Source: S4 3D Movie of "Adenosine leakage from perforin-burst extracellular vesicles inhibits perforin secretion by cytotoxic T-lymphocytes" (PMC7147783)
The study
The authors collect extracellular vesicles (EVs) from the human breast cancer line MDA-MB-231-luc-D3H2LN, ask how they respond to perforin, the pore-forming protein of cytotoxic T-cells, and profile their metabolites.

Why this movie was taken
It follows EVs from cells treated with IFN-γ (50 ng/mL), adsorbed on mica in PBS and imaged by high-speed atomic force microscopy at room temperature. CaCl2, then perforin, was injected into the liquid cell; the movie starts 1475 s after perforin. No dye or label is used: it is a single-panel 3D surface rendering (ImageJ) of a cropped 8-bit scan, where height and grey level both show topography (Z 255 = 100 nm). The crop is 105 × 112 pixels. The caption gives 252 nm (X) and 560 nm (Y), which disagree; the matching 2D scan (1000 nm, 200 pixels) suggests about 5 nm per pixel. The 2D movie is described as 1 frame per s, played at 10 fps; the 3D caption says only 10 fps. No clock is printed. Individual peaks are not labelled.

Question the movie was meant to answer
Does the shape or height of these EVs change in the presence of perforin, and if so how and when?

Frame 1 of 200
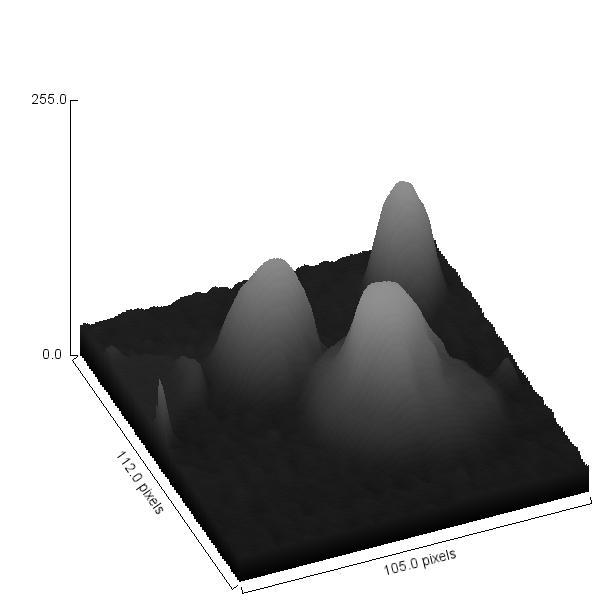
These are extracellular vesicles shed by breast cancer cells: lipid bilayers with membrane proteins, enclosing a watery cargo of proteins, RNA and metabolites. Their parent cells were exposed to IFN-γ, which in other work remodels immune-related membrane proteins and could alter vesicle composition too. From studies elsewhere, perforin binds membranes through its Ca²⁺-dependent C2 domain, assembles into prepores and inserts as arcs or rings (PMC8704153). Tight lipid order repels it and exposed phosphatidylserine traps it in non-porating clusters (PMC6881447), so tumour vesicles might yield or resist. A breached vesicle could leak, open and flatten onto the mica, while a resistant one should keep its height.

About 25 minutes after perforin, three large vesicles still stand as domes, each roughly 41–46 nm above the mica. The rendering exaggerates height: the nearest is a low cap some 240 nm across, with a tall centre and a broad skirt that could be part of the same body, a neighbour pressed against it, or spread membrane. Beside the left vesicle, a thin film about 2–4 nm high lies on the mica with a low, curved body along its rim. It is probably membrane from a vesicle that burst before this movie starts. Individual pores are not resolved, so intact domes do not exclude perforin binding or small leaks, and this is not an untouched baseline.

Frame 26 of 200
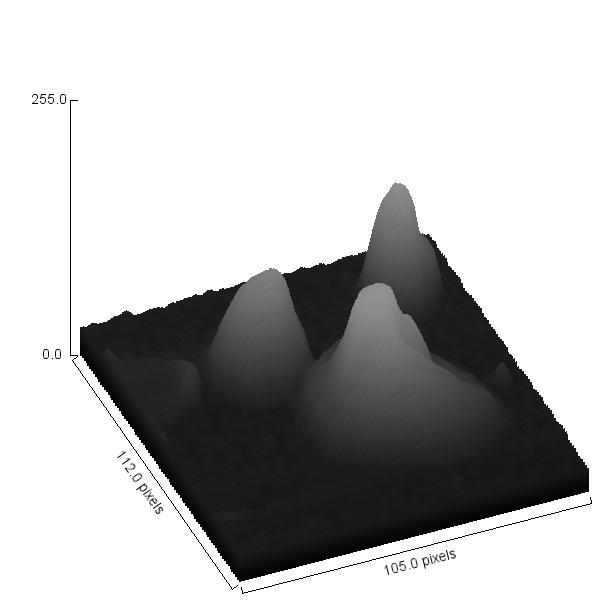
The vesicles are keeping their volume while their surfaces become uneven, which looks more like gradual deformation than bursting. Over about 25 frames (roughly 25 s if each is one scan), the nearest vesicle develops a step on one flank, with its summit narrowing above it, and the farthest gains a lower shoulder. The left-hand vesicle loses its symmetry, with its crest sloping to one side and sinking perhaps 3–4 nm; the other two summits hold their height.

Perforin inserting into one patch could probably soften or wrinkle the bilayer, and slight leakage could let the left vesicle settle. However, shoulders appear on the same side of the two stepped vesicles, and the third steepens there too, so a changed tip or imperfect tracking down the slope could produce this without membrane damage. The small spike near the edge shrinks away over the interval; the field drifts that way, so it may have left the crop rather than dissolved or detached.

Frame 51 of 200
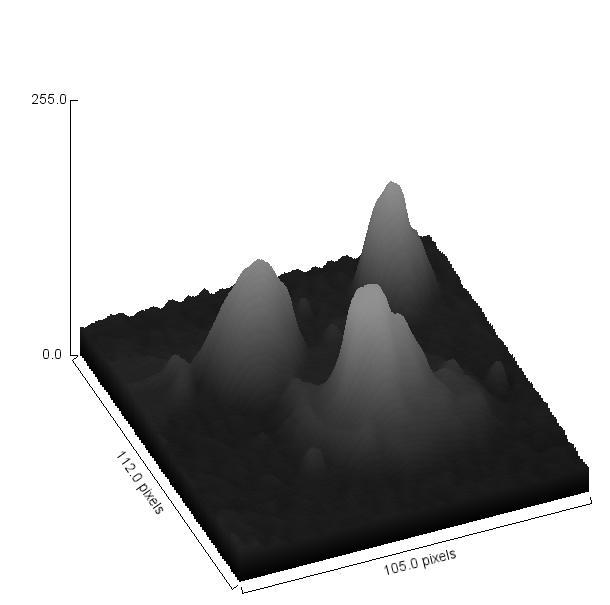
The nearest vesicle is starting to burst. For over 20 frames the three domes barely change, then within one or two frames (about 1–2 s if each is one scan) the side of the nearest vesicle facing its neighbours falls almost to the mica. Its footprint shrinks by about a quarter and its apparent volume by about a fifth, while its summit and flank step still stand. The smooth skirt that remains breaks into a low, lumpy apron, and small bumps appear on the newly exposed floor, probably scraps of membrane or released cargo.

This fits a bilayer that has torn on one side, so that fluid cargo escapes and the roof opens while the rest still holds its shape. Perforin pores could have weakened the membrane until it gave way. However, in the matching 2D scan the torn edge runs nearly along the scan lines, so the tip could have started the tear or pulled it open, perhaps in membrane already softened.

The far vesicle keeps its height and form, so a changed tip or height scale cannot explain the loss. The left vesicle's crest, which had been sinking slowly, jumps by only a few nanometres in the last frame, where a scan-line streak crosses it, so this is not evidence of recovery.

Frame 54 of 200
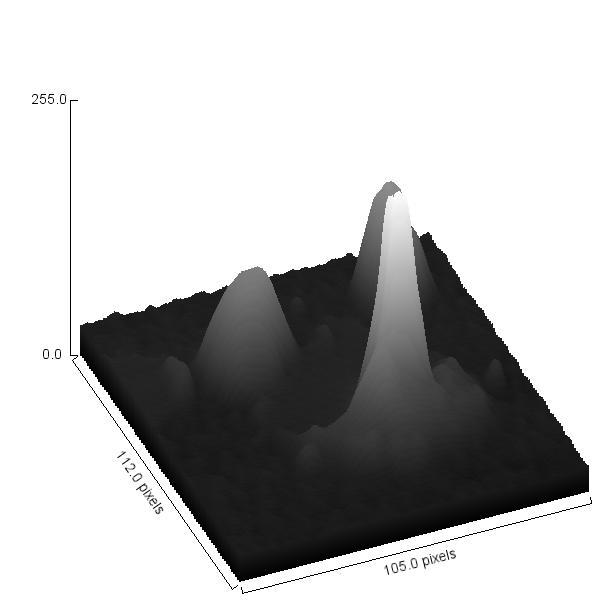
The nearest vesicle's tear spreads while the rest of its body piles up into a column. Over three frames (about 3 s if each is one scan), a narrow spike rises beside the old summit and widens, reaching close to the 100 nm ceiling, or more than 80 nm above the mica, where its top may be clipped. At the same time the vesicle clears from the side facing its neighbours. Its footprint is now a little over half of what it was before the tear, and its apparent volume has fallen by about two fifths, so height gained at one point goes with loss overall.

That combination makes osmotic swelling through small pores unlikely, because a swelling vesicle would gain volume. The torn membrane is more probably recoiling from the opening and rolling or folding onto the part that still adheres, carrying trapped contents with it. Perforin could have made the tear, since a large opening leaves a free bilayer edge that tends to curl. The scanning tip could equally push loose membrane into a heap, and a tall, soft flap would also look exaggerated if the tip lifts it.

The far vesicle keeps its height and the left one stays within a few nanometres of its own, so the event is local. The floor left behind is smooth and very low, as a membrane sheet still stuck to the mica would be.

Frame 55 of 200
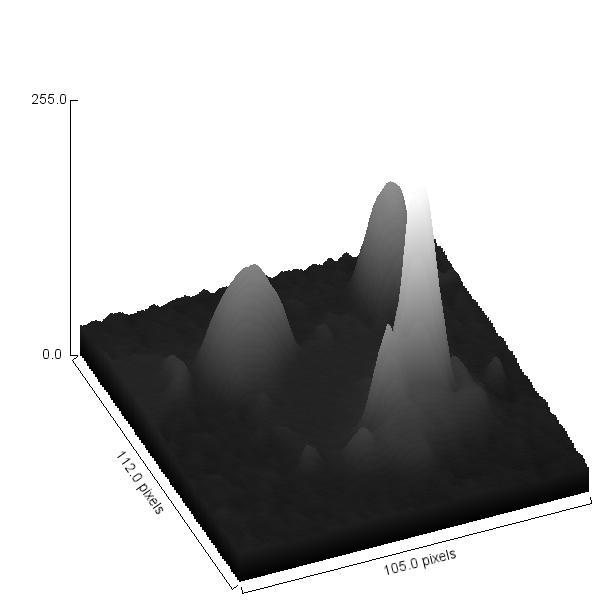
The nearest vesicle continues to empty, and its remaining membrane is breaking apart. In one frame (about 1 s if each is one scan), the column's top moves away from the cleared side, leaving a lower peak, perhaps 40–50 nm tall on the scale, with a sharp notch between them. The apron breaks into distinct small mounds. The footprint is now about half of its size before the tear, although the column still stands near the 100 nm ceiling.

The lower peak is probably a fold or torn flap trailing behind the heap of membrane as it recoils from the opening. In the matching 2D scan the column and this tail lie along the torn edge, with ragged streaks along the scan lines, which suggests loose material that the tip can drag. A separate vesicle riding over its neighbour is therefore less likely, although not excluded. Perforin may have opened the membrane, but the sideways movement could come from membrane tension, the tip, or both.

The far and left vesicles keep their height. The clipped top hides any further rise, and no individual pore is resolved.

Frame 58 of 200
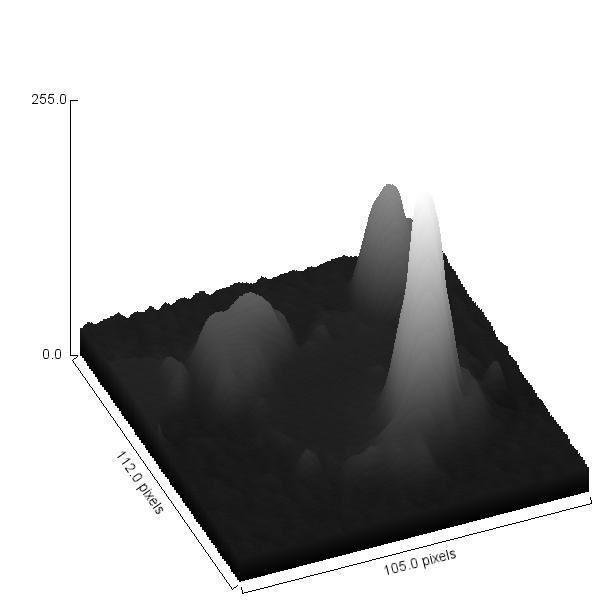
The left vesicle now gives way too, some six or seven frames after its neighbour began to burst. Over the last two frames (about 2 s if each is one scan), the side facing its burst neighbour slumps to less than half its height, then the crest drops roughly 10 nm and a second shoulder appears. It loses about a fifth of its apparent volume while its outline does not shrink, as expected if the roof collapses and spreads before the edges retract. The far vesicle and small bumps keep their heights, so a change in height scale is unlikely.

Perforin pores could let contents out until the bilayer tears. The slump starts on the side that had touched the bursting vesicle, so that vesicle may have pulled on shared or attached membrane as it recoiled; firmer tip contact could do the same.

The nearest vesicle's lower peak joins the column within one frame, so the notch was a passing fold. What remains is a single heap near the height ceiling, narrowing at its base. It covers well under half of the old footprint, and the rest is now a smooth, low floor.

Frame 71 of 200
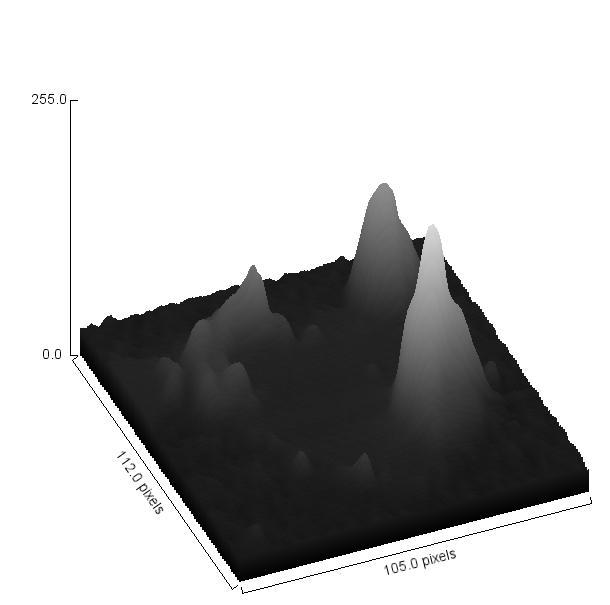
The left vesicle has burst and is opening out, so its sag was not simple, even deflation. Within several frames its dome becomes a cluster of low knobs. The side facing its burst neighbour then clears down to the same thin floor, until by the end (about 13 s if each frame is one scan) the remnants form a curved rim around the opening. In the last few frames one part of the rim rises into a spike, some 15 nm above the knobs. Free bilayer edges tend to curl or reseal, which could lift such folds; the tip could also stand a flap on end.

The nearest vesicle's burst is nearly complete. Its column loses roughly 14 nm, most of the apron vanishes, and only small bumps mark the far edge of the old outline. Compared with its state before the tear, it has lost over 60% of its apparent volume and about 70% of its footprint, so much of its contents and some membrane have gone into solution or into scraps too small to count. The vacated floor stands about 2–3 nm above the mica, close to but less than the roughly 4.5 nm of a pure lipid bilayer (PMC3588056). It is probably a sheet of the vesicle's lower membrane still stuck down.

The far vesicle keeps its height, so vesicles in the same perforin bath respond unequally, or differ in how firmly they adhere.

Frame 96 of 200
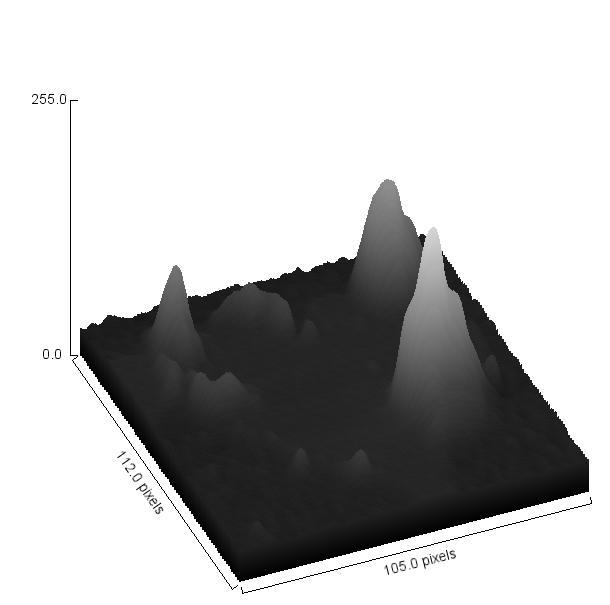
The left vesicle's torn rim thins, breaks and gathers into separate bodies. The spike is gone within four frames (about 4 s if each is one scan), so it was a passing fold. The remaining curved strip, some 15–20 nm high, retracts away from the opening until it splits into an arc on one side and a group of knobs on the other. Then, in a single frame, a rounded peak about 37 nm above the mica appears at the outer end of the knobs, where a knob had stood moments before.

The peak then keeps its form. A strip of bilayer probably snapped loose and curled or resealed into a compact body there, since exposed edges cost energy, with or without perforin. The group lost volume while the strip was thinning and regained only part of it when the peak appeared. A vesicle arriving from solution, or material swept aside by the tip, would look similar.

The far vesicle and the small bumps stay put. The heap left by the nearest vesicle loses only a few nanometres. In the matching 2D scan the thin film around it also spreads beyond the old outline, which fits fluid membrane wetting the mica. Sharper shoulders on the heap and the far vesicle again face the same way, which suggests tip tracking.

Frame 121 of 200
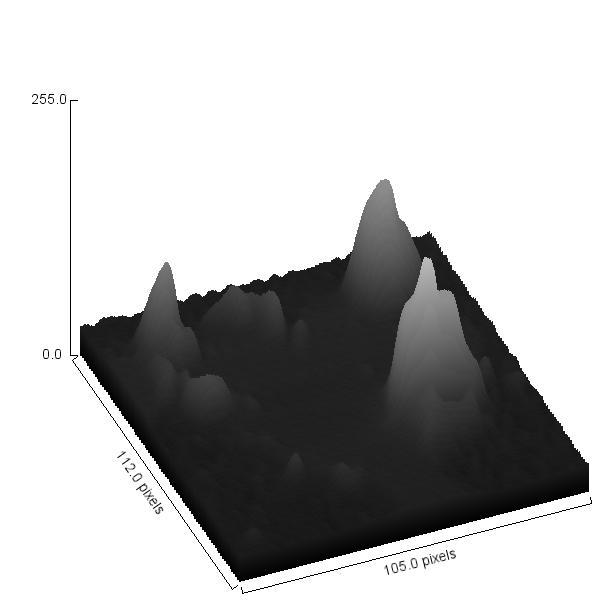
The heap left by the burst nearest vesicle is settling from the top, with its narrow cap sinking while the body below stays full. The cap loses roughly 10 nm in the first seven frames or so (about 7 s if each is one scan), then wavers and ends perhaps 5–10 nm lower than it began. The heap's total volume hardly changes. Its flank shoulder stays at about the same height but broadens, and a lump appears at its foot by the end. Membrane stacked or folded in the cap is probably relaxing into the wider body. Since this vesicle has already opened, the sinking need not mean fresh leakage through perforin pores.

The far vesicle keeps its height and its shoulder softens while the heap's widens, so tip tracking alone no longer explains both shoulders.

Among the left vesicle's remains, the tall peak persists, supporting a stable body, and gains a small knob at its foot. Two neighbouring knobs become one rounded mound, perhaps by fusing or by packing too closely to resolve.

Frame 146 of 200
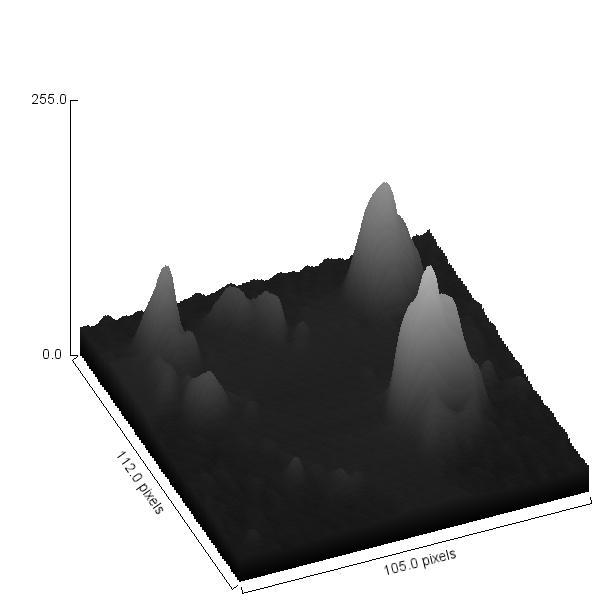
The burst vesicles' remains have reached a quieter state, with little net change over 25 frames (about 25 s if each is one scan). The narrow cap on the nearest heap falls by up to about 10 nm, then regains roughly 5 nm within a few frames, while the body and broad shoulder hold their size. This up-and-down motion points to a soft cap that flexes or gives under the tip, so not every dip means membrane relaxing into the body.

The left vesicle's remains keep their arrangement. The tall peak and the knob at its foot persist, so they are probably stable, closed or firmly adsorbed bodies, and the rounded mound beside them only becomes more pointed. The far vesicle stays essentially unchanged. Nearly half an hour into perforin exposure, then, the damage in this crop is not spreading: the broken membrane has found a stable arrangement and the surviving vesicle still stands, although unresolved pores in it remain possible.

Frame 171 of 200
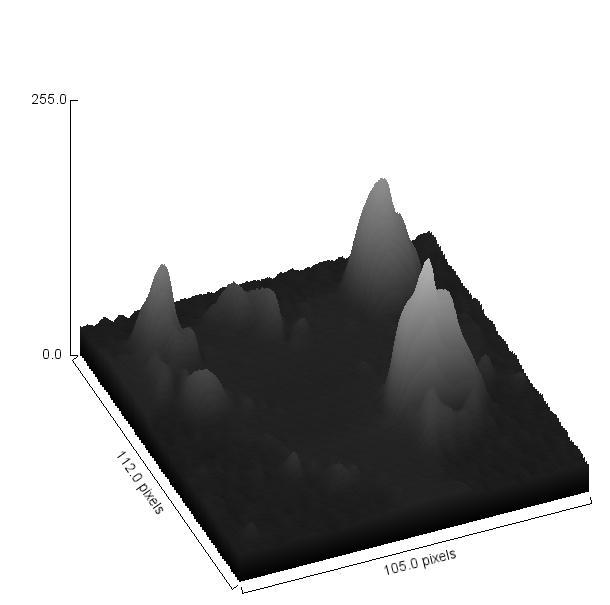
The burst vesicles' remains stay quiet, so the damage is not progressing. Over these 25 frames (about 25 s if each is one scan), the nearest heap keeps its broad shoulder and full body. Its cap blunts briefly partway through and then recovers. Its net rise of about 3 nm includes about 1 nm shared with the mica, so it is not swelling. The tall peak among the left vesicle's remains holds its form, as a closed or firmly adsorbed body would. The far vesicle also keeps its height, which argues against slow bulk leakage from this one remaining dome.

The one local change is at the nearest heap's foot, where the low lump fluctuates, then stands out as two small bumps joined by a saddle. This is probably a membrane fold or small vesicles packed against the heap, though better tip tracking at the slope's base could also sharpen it. The rounded mound among the left vesicle's remains has lost the point I noted earlier, so that was a passing shape or tip effect.

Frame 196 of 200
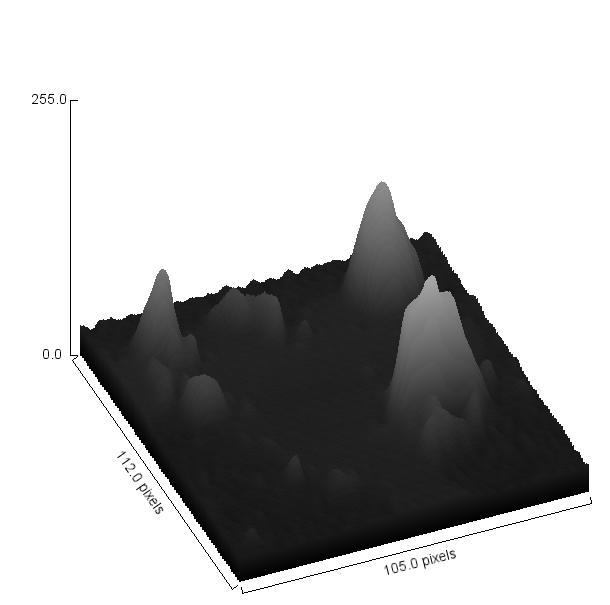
The cap of the nearest heap keeps flexing rather than sinking steadily. Partway through the interval it drops almost to the level of the flank shoulder, so that the heap looks blunt, and stands up again within a few frames (a few seconds if each is one scan). It dips again near the end, finishing about 5–6 nm lower, of which about 1 nm is a lowering shared with the mica. A loose fold of membrane that the tip presses down and releases would behave this way.

The flank shoulder and the girth of the body hold, so the heap is not losing bulk. The two bumps at its foot, which I had read as a fold or small vesicles, keep changing outline, so they are poorly resolved or mobile.

The far vesicle and the left vesicle's remains hold their forms. In this crop, then, two vesicles burst abruptly during perforin exposure while a third persisted; without an untreated control here, perforin cannot be separated from tip forces as the cause.

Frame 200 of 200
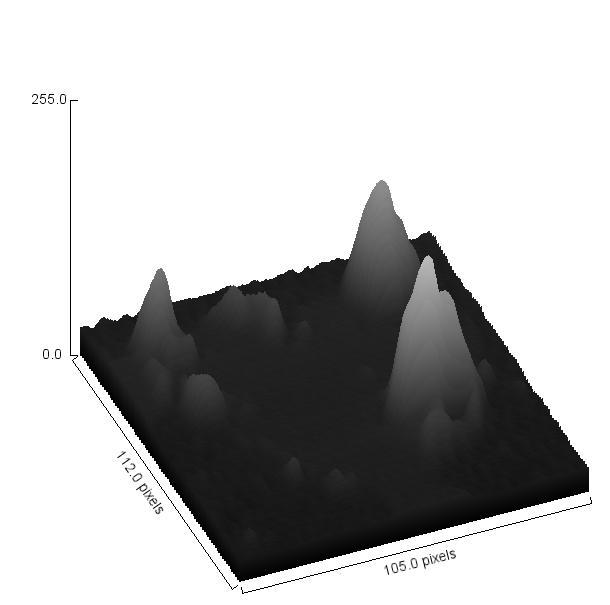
The cap of the nearest heap is still flexing, since it recovers its height almost at once. Its summit jumps by roughly 8 nm in one frame (about 1 s if each is one scan), loses about 5–6 nm over the next two, then regains most of it. The squared edge of the upper body softens, partly returns and softens again, while the flank shoulder stays within about 2 nm. A soft or loosely held fold of membrane yielding to the tip is likely; perforin could have softened it, but these frames cannot show that.

The far vesicle and the left vesicle's remains keep their heights, so the motion is local. The movie ends with one large vesicle still standing as a dome and two reduced to heaps and fragments around a thin film. The remains are no longer collapsing, so bursting was a brief event followed by a stable arrangement. Small pores in the surviving vesicle could remain undetected.

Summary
Breast cancer EVs are fluid-filled bilayer sacs whose shape on mica reflects membrane tension, internal pressure and adhesion. In other work, perforin binds membranes with Ca²⁺ and opens pores that can release contents (PMC8704153). At one scan per second, the movie covers about 1475–1674 s after perforin.

Three large vesicles begin as domes 41–46 nm above the mica and change little until about 1524 s. A thin film with a curved rim already lies beside one of them, probably left by an earlier burst. At about 1524–1525 s the nearest vesicle tears on one side. Within about 5 s it loses half its footprint, while the rest heaps into a column near the 100 nm ceiling. By 1545 s it has lost over 60% of its apparent volume, leaving a heap and a film about 2–3 nm high. From about 1531 s the left vesicle slumps on the side facing that rupture and opens into a curved rim. The rim thins and splits, and at about 1563 s part of it becomes a compact 37 nm peak. The far vesicle gains a shoulder but keeps its height. After about 1595 s little changes except a flexing cap.

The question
Yes. In the presence of perforin, two of the three EVs burst while one persists. The nearest tears and heaps up (frames 50–58), clears most of its footprint by frame 71, and its heap settles until about frame 121. The left one bursts from frame 57, clears on one side by about frame 69, and regroups by frame 89. The far vesicle holds its height from frame 1 to frame 200. The tall column is gathered remains, not swelling: volume falls while height rises.

The movie answers "how and when" clearly for this window, but it lacks a pre-perforin view, the first 1475 s and a control of its own, and it resolves no pores. In a companion movie of vehicle EVs given CaCl₂ without perforin, no vesicle burst in about 300 scans, although the tallest sank from about 50 to 31 nm while keeping its volume. So sinking alone is not bursting, and the tearing seen here goes beyond it. That control uses other EVs, and tip force could still start or extend a tear, so perforin is a likely but unproven cause.

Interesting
1. The burst vesicle leaves a thin film over its footprint, which later extends beyond the old outline. It is probably lower membrane stuck to the mica and spreading. I am confident of the film, moderately of its identity, because 2–3 nm is less than a bilayer's roughly 4.5 nm (PMC3588056). Force curves through the film or a membrane dye would test it.

2. The left vesicle bursts six or seven seconds after its neighbour, starting on the side facing it. The first rupture may have pulled on attached membrane, or the tip or perforin may have acted on both. My confidence is low with one pair. Comparing burst times of touching and isolated vesicles would test it.

3. A torn strip turns into a compact, lasting peak within one scan. It may have resealed into a small vesicle or simply curled up. I am confident of the abrupt change, less so of resealing. A trapped cargo dye with a membrane dye, or cryo-EM before and after perforin, could separate these. Varying tip force, with and without perforin, would show how much of the reshaping the tip causes.

